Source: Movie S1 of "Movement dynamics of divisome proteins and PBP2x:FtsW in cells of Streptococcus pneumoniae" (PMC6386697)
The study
The authors tag cell division and peptidoglycan synthesis proteins in the ovoid bacterium Streptococcus pneumoniae and film them in living cells, to learn how each behaves during division. FtsZ is a tubulin homolog that polymerizes into filaments and bundles, which form rings at division sites.

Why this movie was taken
It is part of the basic description of FtsZ in otherwise normal cells (strain IU9985, unencapsulated D39 background, no drug treatment). Grey-white signal is FtsZ-sfGFP, made from its native chromosomal locus; cell outlines are not shown. The paper says a prominent fluorescent band at midcell in a newly separated cell is an FtsZ ring. Imaging is TIRF microscopy, which lights only a 100-150 nm slice, of cells on agarose pads in C+Y medium, pH 7.1. Single panel. Images were taken every 1 s for about 9 min according to the caption; the printed clock runs 0 to 538 s, and many file frames appear to be duplicates, so the effective step may be about 2 s. Scale bar 1 µm.

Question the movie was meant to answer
How do the position, number and brightness of FtsZ structures change over several minutes in growing cells, and is any movement visible within them?

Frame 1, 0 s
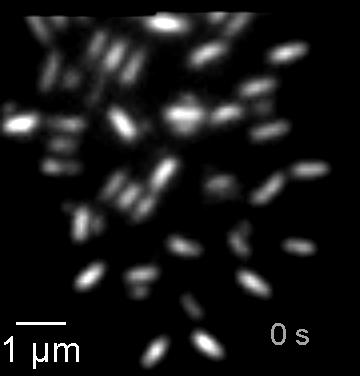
The FtsZ in these pneumococci is assembled mostly into division rings, and the population is unsynchronised. FtsZ is a GTPase whose filaments add subunits at one end and lose them at the other, so in other work they treadmill around the cell circumference. The ring they form recruits the enzymes that build septal and peripheral wall at midcell. Pneumococcus divides in successive parallel planes, and before one division finishes, FtsZ is known to move to the equators of the future daughters, guided by MapZ, which marks those sites.

Each FtsZ-sfGFP band is the arc of a ring lying against the coverslip, seen side-on across the unseen cell. Many are single, bright bands about 0.7 µm long, as expected for mature midcell rings in cells early in division. Elsewhere, three roughly parallel bands probably represent an old septum between two new equatorial rings. In one such trio the middle band is shorter and dim, consistent with a constricting septum losing FtsZ, while the outer bands are unevenly filled, as if still assembling. One very bright band has fainter signal on both sides, possibly FtsZ beginning to leave midcell.

The movie now tests whether these structures appear, dim or move over minutes, and whether filaments travel within them.

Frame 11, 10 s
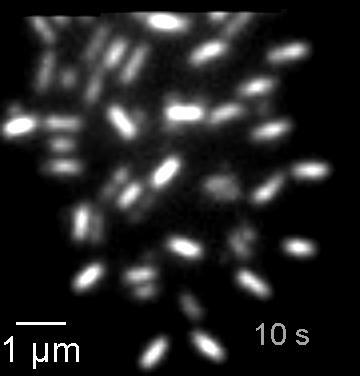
FtsZ is already remodelling within seconds, mainly in the sparse rings, while mature midcell rings hold their position and length. In the central trio, the middle ring persists but both flanking structures change. One stretches into a thin line, shrinks to a patch and nearly vanishes by 10 s; the other thins, then regains a brighter spot at one end. In the neighbouring trio, an outer band that was filled mostly at one end becomes nearly even.

These flanking structures are probably nascent equatorial rings made of a few short filaments, whose treadmilling carries gaps and FtsZ-rich stretches through the thin illuminated arc. Known FtsZ speeds of roughly 30 nm/s would allow about 0.3 µm of travel here, although local assembly and disassembly could look similar. A mature ring has many overlapping filaments, so the same turnover would be hidden. Many bands brighten along with the background, so that shared rise need not mean FtsZ recruitment.

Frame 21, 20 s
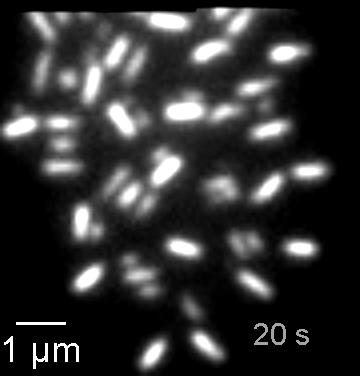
FtsZ keeps travelling through the sites beside established rings, so sparse structures regain signal as readily as they lose it. In the central trio, the flank that had nearly vanished regains FtsZ as a short patch that enters at one end and moves about 0.2 µm toward the other in 6 s, roughly 34 nm/s. That steady one-way shift fits a treadmilling bundle entering the illuminated arc better than new filaments appearing in place; other pneumococcal work puts these filaments at about 30 nm/s (PMC8687745). The opposite flank fills from a spot into an even band. New patches also form beside the neighbouring bright ring and on the previously empty side of a two-band group, probably other bundles coming round.

The fastest change is in the upper-left cluster, where one dim band becomes intensely bright along its length within about 1-2 s and stays so. At about 30 nm/s, treadmilling would cover at most 60 nm in that time, so a dense bundle probably swung into the thin illuminated slice, or the cell shifted.

Established rings stay in place, with no comparable travel along them.

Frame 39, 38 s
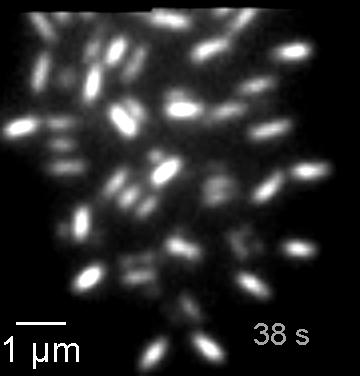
FtsZ bundles now cross nascent rings from end to end, so gains and losses at sites flanking the same ring are not synchronised. In the central trio, the patch that entered by 20 s reaches the far end and slips out near 30 s, and fresh signal returns by 38 s while the opposite flank fills and brightens. With a circumference of roughly 2.2 µm, one filament at 30 nm/s would need over 70 s to come round, so this quicker return probably reflects several separate filaments.

The same drift appears elsewhere. Beside the brightest ring, a patch moves at about 19 nm/s, and a patch on the upper side of the lower group crosses its nascent ring. Beside the ring next to the left trio, FtsZ grows from a patch into a band along most of the ring's length. Below and left of the central trio, a patch slides along one side of the mature ring and disappears at its end, as a faint one appears on the other side.

Flanking signal can therefore vanish because a bundle passes onto the unlit side of the cell, without FtsZ leaving the nascent ring. Mature rings stay in place, though some change in brightness.

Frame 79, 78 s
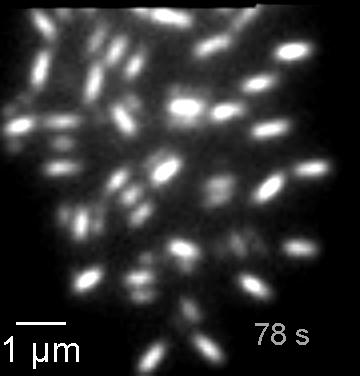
In several cells, FtsZ now flanks the old midcell ring on both sides at once. The clearest is the cell below and left of the central trio: by about 45 s its lone bright ring has a partial band on each side, and both sides hold signal at 78 s, although its distribution keeps shifting along them. In the lower group, a second flank builds on the empty side while the original one shrinks to a spot.

FtsZ travels along these nascent rings. Beside the ring next to the left trio, a patch crosses nearly the whole illuminated arc between 46 and 68 s at about 20 nm/s, and a patch toward the lower right does the same at about 23 nm/s. In the central trio, another moves at about 29 nm/s from 43 to 62 s. These speeds fit treadmilling bundles. In the left trio, one outer band thins to a spot near 65 s, then refills.

The new bands sit about 0.33 µm from the bright ring, against about 0.4-0.45 µm in the trios with dimmer middle rings. Comparing cells, this fits nascent rings moving outward as midcell wall synthesis lengthens the cell, probably carrying MapZ along.

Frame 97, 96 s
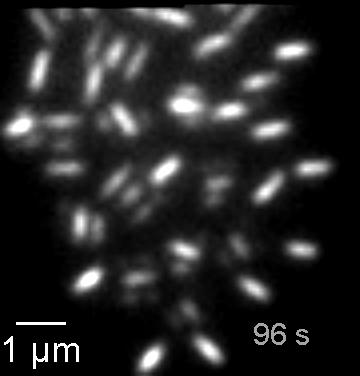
FtsZ bundles continue to pass through the nascent rings, so each side of a cell brightens and dims on its own schedule. In the cell below and left of the central trio, the FtsZ patch on one side drifts to the end of its visible arc and is gone by about 87 s, while signal fills along the other side. The lower group likewise loses most of both flanks by 96 s, more than the field-wide dimming explains; on one side a patch had just moved across the arc. These losses are probably bundles treadmilling onto the unlit flank of the cell, though disassembly may contribute.

Elsewhere FtsZ arrives. At the left edge, a patch beside a bright ring moves along it at about 20 nm/s from 78 s. The mature ring beside the left trio gains a patch on its empty side from about 84 s, and the diffuse signal on one side of the brightest ring resolves into a distinct patch.

In the central trio, one outer band spreads from a compact stretch into a longer, thinner line by 87 s; the other lengthens and dims. The left trio's middle band dims further than its neighbours, consistent with FtsZ leaving the old septum.

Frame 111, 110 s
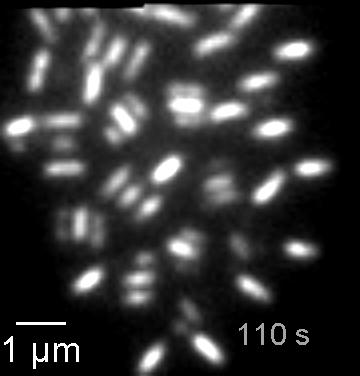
FtsZ enters the visible arcs of nascent rings in several cells, moving steadily enough to support treadmilling. Beside the mature ring next to the left trio, an FtsZ patch advances parallel to that ring by about 0.25-0.3 µm in 14 s, roughly 16-20 nm/s, and the ring to the right of the lower trio gains a flanking patch that advances at about 20 nm/s. Such gradual one-way shifts are hard to explain by random local assembly. They are a little slower than the roughly 30 nm/s reported for these filaments (PMC8687745), perhaps partly because motion around the curved cell is foreshortened. FtsZ builds up on the opposite side of the ring next to the left trio only near 110 s.

Around the brightest ring, patches extend into bands on both sides, forming a trio. The lower group regains one flank as a bright band by about 103 s, then a patch on the other. The cell below and left of the central trio is again occupied on both sides. These gains change shape, so they exceed the field-wide brightening.

In the central trio, one flank gains a second patch, joins into a line by 103 s, then shortens to a compact patch by 110 s.

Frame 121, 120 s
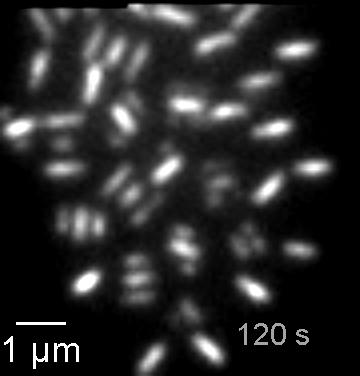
FtsZ patches now travel along nascent rings in several neighbouring cells, as expected of treadmilling. In the central trio, the patch that had compacted by 110 s shifts steadily toward one end by about 0.3 µm in 10 s, leaving a dim tail. The flank also loses signal overall, as it would if the bundle were rounding the cell out of the illuminated slice; disassembly at the trailing end could contribute. In the lower group, a patch moves and spreads at about 20 nm/s, so three bands are visible. The patch beside the ring to the right of the lower trio continues at about the same speed.

The number of visible bands still differs between cells. Below and left of the central trio, both flanks brighten against the field-wide dimming, and one becomes a compact bright stretch. FtsZ meanwhile fades from both flanks of the brightest ring and from the ring beside the left trio, so the trio around the brightest ring is no longer clear.

Toward the lower right, several patches appear around one dim band, probably bundles coming into view in nascent rings, although a slight cell tilt could also bring them into the illuminated slice.

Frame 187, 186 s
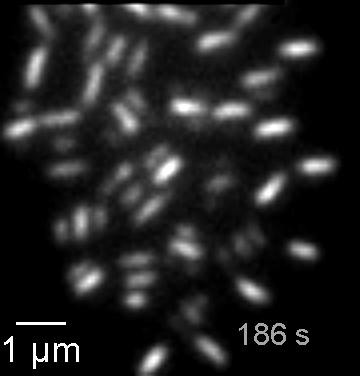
FtsZ crosses nascent rings in bright sweeps, so a flank as bright as the mature ring can leave view. In the cell directly above the central trio, a patch enters at one end near 120 s, moving at about 37 nm/s. More signal comes from the other end, and the flank rivals the ring near 142 s as the two overlap. Its signal then drifts out and is nearly gone by about 155 s. This fits treadmilling bundles passing through the illuminated arc better than a burst of assembly and disassembly.

On that ring's opposite side, one patch crosses in about 20 s, then another returns the other way from 160 to 184 s, each at about 20 nm/s, so bundles can travel in both directions around the same nascent ring. Beside the ring next to the left trio, another crosses between 150 and 178 s.

The brightest ring shows a complete trio near 142 s, then loses sight of both flanks; the lower group loses and regains its pair. In the central trio, the compacted flank lengthens into a full band while the middle ring keeps dimming, consistent with FtsZ shifting from the old septum; the opposite flank dims by 186 s. A lower-left cell, so far a single ring, gains a flanking patch.

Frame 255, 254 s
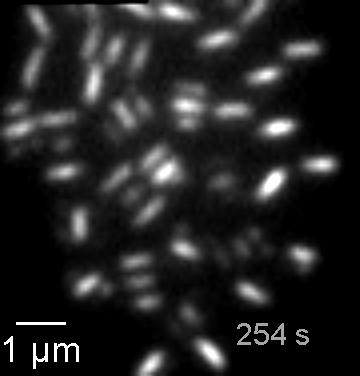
FtsZ remains continuously visible in the older nascent rings, while in younger ones bundles still pass through. In the central trio, the flank last seen faint has refilled into a full, even band, and the opposite flank stays filled as the middle ring dims further. That supports FtsZ passing from the old septum to the daughters' equators. Such rings probably hold enough overlapping bundles that when one rotates out of view another fills the arc.

The brightest ring has both flanks by 209 s and shows them again at 254 s, but patches keep shifting along each. The lone ring below and left of the central trio loses sight of both flanks by 254 s. In the lower-left cell, the flank that appeared by 186 s has drifted to its arc's end and gone by 209 s; on the other side a patch then crosses from end to end between 230 and 254 s at about 17 nm/s. This is what a ring carrying only one or two bundles should look like through a slice that shows only part of its circumference.

A previously single ring at the right edge gains a side patch from about 215-220 s, perhaps its first nascent filaments.

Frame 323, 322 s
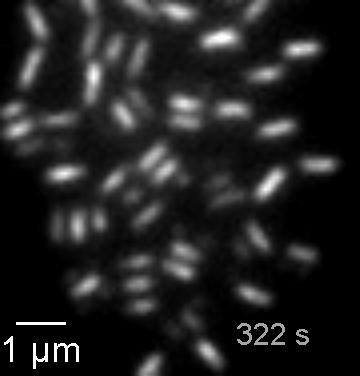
FtsZ bundles pass repeatedly around the same nascent rings while mature rings stay in place. In the lower-left cell, three patches cross one flank in turn, beginning near 276, 300 and 325 s, the last only just entering view; the first two move in the same direction at about 20-24 nm/s. They follow one another sooner than a single bundle could circle the cell, so this nascent ring probably carries several. The lone ring below and left of the central trio shows both flanks by 277 s, loses one as its patch crosses and leaves by about 295 s, and regains it by 322 s. FtsZ thus keeps to the same planes, as expected if stable MapZ rings mark them (PMC8687745).

The brightest ring nearly loses sight of both flanks by 299 s, then shows only one fully. The ring to the right of the lower trio acquires a flank as bright as itself, after an earlier patch has crossed the same arc at about 20 nm/s.

Older sites look more continuous: toward the lower right, intermittent patches give way to one lasting band. In the central trio, the middle ring shrinks to a small spot while both daughters' rings persist, consistent with a closing septum losing its last FtsZ.

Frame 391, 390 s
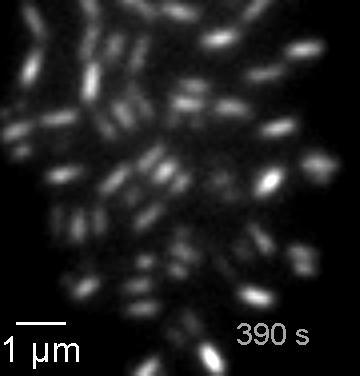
FtsZ is now visible on both sides of more midcell rings, although bundles still travel through the younger nascent rings. In the ring beside the left trio, the emptier side gains a patch by about 340 s and a full band by 356 s, then dims. Directly above the central trio, one flank thins and refills while a compact patch builds on the other by 390 s, giving three structures.

Around the brightest ring, visible occupancy switches sides: one flank fades to two faint spots as the opposite one grows from a patch into a full band. The two nascent rings therefore change independently, as expected if each carries its own bundles. The bright flank beside the ring to the right of the lower trio breaks into smaller moving patches, and the lower-left cell's third successive patch finishes crossing at about 20 nm/s by 342 s.

Below and left of the central trio, both flanks are present for most of this interval, though unevenly, and lie farther from midcell than at 78 s, about 0.4 µm. The central trio's closing septum keeps only a faint trace of FtsZ while both daughter rings persist, consistent with a nearly completed handover.

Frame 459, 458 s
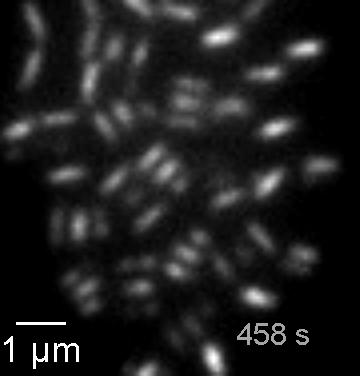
FtsZ builds up in a second ring toward the lower right, where another cell appears near the end of its handover. A faint trace parallel to the persistent band becomes a patch by 413 s and a band by 447 s, with a dim patch midway. The two bands sit about 1 µm apart, as in the central trio, so they are probably sister equators loaded at different times around a closing septum. Further up, diffuse patches yield a short band by 424 s, which thins, then condenses by 458 s.

Less advanced cells still show bundles in transit. In the lower-left cell, a patch crosses one flank between 442 and 458 s at about 16 nm/s, opposite to the three successive sweeps at this site between 276 and 342 s, so one nascent ring can carry bundles in either direction at different times. The lower trio has almost no signal in either flank near 435 s, one side having emptied after a patch drifted to its end by about 412 s, and regains only fragments by 458 s.

The brightest ring shows three bands by 401 s and again at 458 s, so signal on its second side did not come at the first's expense.

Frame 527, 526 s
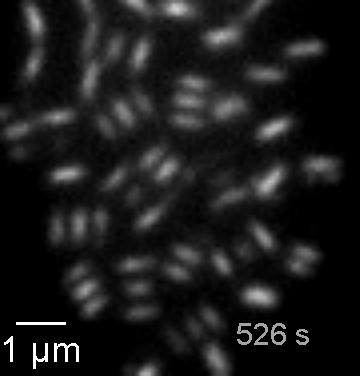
FtsZ now fills both flanking rings more continuously in several cells, and its share is shifting away from the old rings. The lower trio regains both flanks by about 469 s and keeps them to 526 s. Over the preceding minutes its flank signal has risen from about a third to roughly nine-tenths of the middle ring's, a within-cell comparison that field-wide dimming cannot produce. To its right, one flank that had carried passing patches becomes a full band from about 455 s and stays filled, as expected once enough bundles overlap, although the opposite flank fades. The lower-left cell's patches also become bands.

Below and left of the central trio, one flank nearly empties by 481 s but is strong again by 503 s. Its flanks now sit about 0.44 µm from the ring, against 0.33 µm at 78 s, so outward movement occurs within one cell, probably as wall is added at midcell. At about 0.25 nm/s, it is roughly eighty times slower than FtsZ's travel around the ring, so this drift and the treadmilling are distinct motions.

Flanks still come and go around the brightest ring. At the bottom, diffuse FtsZ resolves into dim parallel bands, probably another assembling set.

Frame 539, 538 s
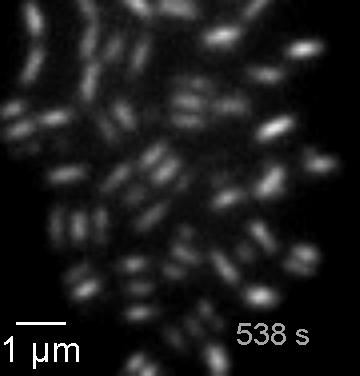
FtsZ is still travelling through nascent rings as the movie ends, while old midcell rings stay in place. In the lower-left cell, one flank empties by about 534 s because its patch completes a sweep begun near 512 s, at about 17 nm/s. It narrows at the far end as it leaves the illuminated arc, so its quick final loss needs no abrupt disassembly. The ring beside the left trio also loses one flank, and the brightest ring keeps only patches on one side.

FtsZ arrives in the same way: at the left edge, a patch enters at the end of its arc and becomes a band nearly as bright as its ring within about 6 s. The ring right of the lower trio regains its third patch.

The central trio keeps both daughter rings and only a dim septal trace. Overall, mature rings hold position, nascent rings move slowly outward, and FtsZ bundles circulate around them in both directions. Their flickering therefore largely reports bundles entering and leaving the illuminated slice, while the average FtsZ share of the nascent rings rises.

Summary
FtsZ forms rings that organise wall synthesis at midcell, then moves to the equators of the future daughters before division ends. The cells are unsynchronised, so stages appear side by side. Many cells begin with one bright midcell ring, flanked on either side by sparse FtsZ in nascent rings. In other work, MapZ rings guide such nascent FtsZ outward over about 9 min (PMC8687745).

Mature rings hold their positions. Beside them, FtsZ patches enter at one end of the visible arc, cross it in roughly 15-45 s and leave at the other. Such sweeps recur throughout the movie, in both directions, typically at 20-25 nm/s, which fits treadmilling. A flank that vanishes has therefore often rotated out of the thin illuminated slice. Averaged over 90 s, flank signal nevertheless rises relative to the middle ring in all eleven cells measured, and older flanks become continuous bands. In the central and left trios, the middle ring dims to a trace by about 390 s while both outer rings persist, as expected if FtsZ leaves a closing septum. MapZ marking and septal closure come from other work or inference; neither is imaged here.

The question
The movie answers most of this. Position: mature rings stay at midcell, while nascent rings move slowly outward, from about 0.33 to 0.44 µm in the cell below and left of the central trio (78-526 s). Number: many cells go from one structure to two or three, and near the end of handover two strong rings remain (both trios, 390-538 s), but a count at one moment misses bundles on the unlit side. Brightness: absolute amounts cannot be read because field brightness fluctuates and falls, but within cells the flanks gain relative to the middle. Movement: yes. Directional travel occupies about a quarter of the short time windows examined in flanking rings, with both directions equally common, but only about 3% in mature rings and less than a tenth in the most settled outer rings. Dense mature rings probably hide the same motion, since too many filaments overlap.

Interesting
1. Nascent rings separate as FtsZ leaves the septum. In the central trio their spacing grows from about 0.75 to 1.05 µm, and in the left trio from about 0.9 to 1.15 µm. Midcell wall growth probably carries them outward, far more slowly than FtsZ travels around them. I am confident of the separation, less of the cause. Imaging MapZ, FtsZ and pulse-labelled wall together would test it.

2. Sister nascent rings often fill unequally for minutes: in the cell just above the central trio, one flank is mostly continuous from about 185 s while the other shows only occasional sweeps. Chance nucleation or unequal pole age could explain this. The visible asymmetry is clear, its cause unknown, and unequal tilt is possible. Following lineages and imaging whole rings would distinguish these.

3. One nascent ring can carry bundles in opposite directions: in the cell above the central trio, one sweep at 138-158 s is followed by a reverse sweep at 160-184 s, and the lower-left cell reverses between 342 and 442 s. Separate bundles of opposite polarity are more likely than one bundle turning round, with moderate confidence. Imaging vertically oriented cells, with whole rings in view, would test this; a GTPase-impaired FtsZ should slow the sweeps if they are treadmilling.

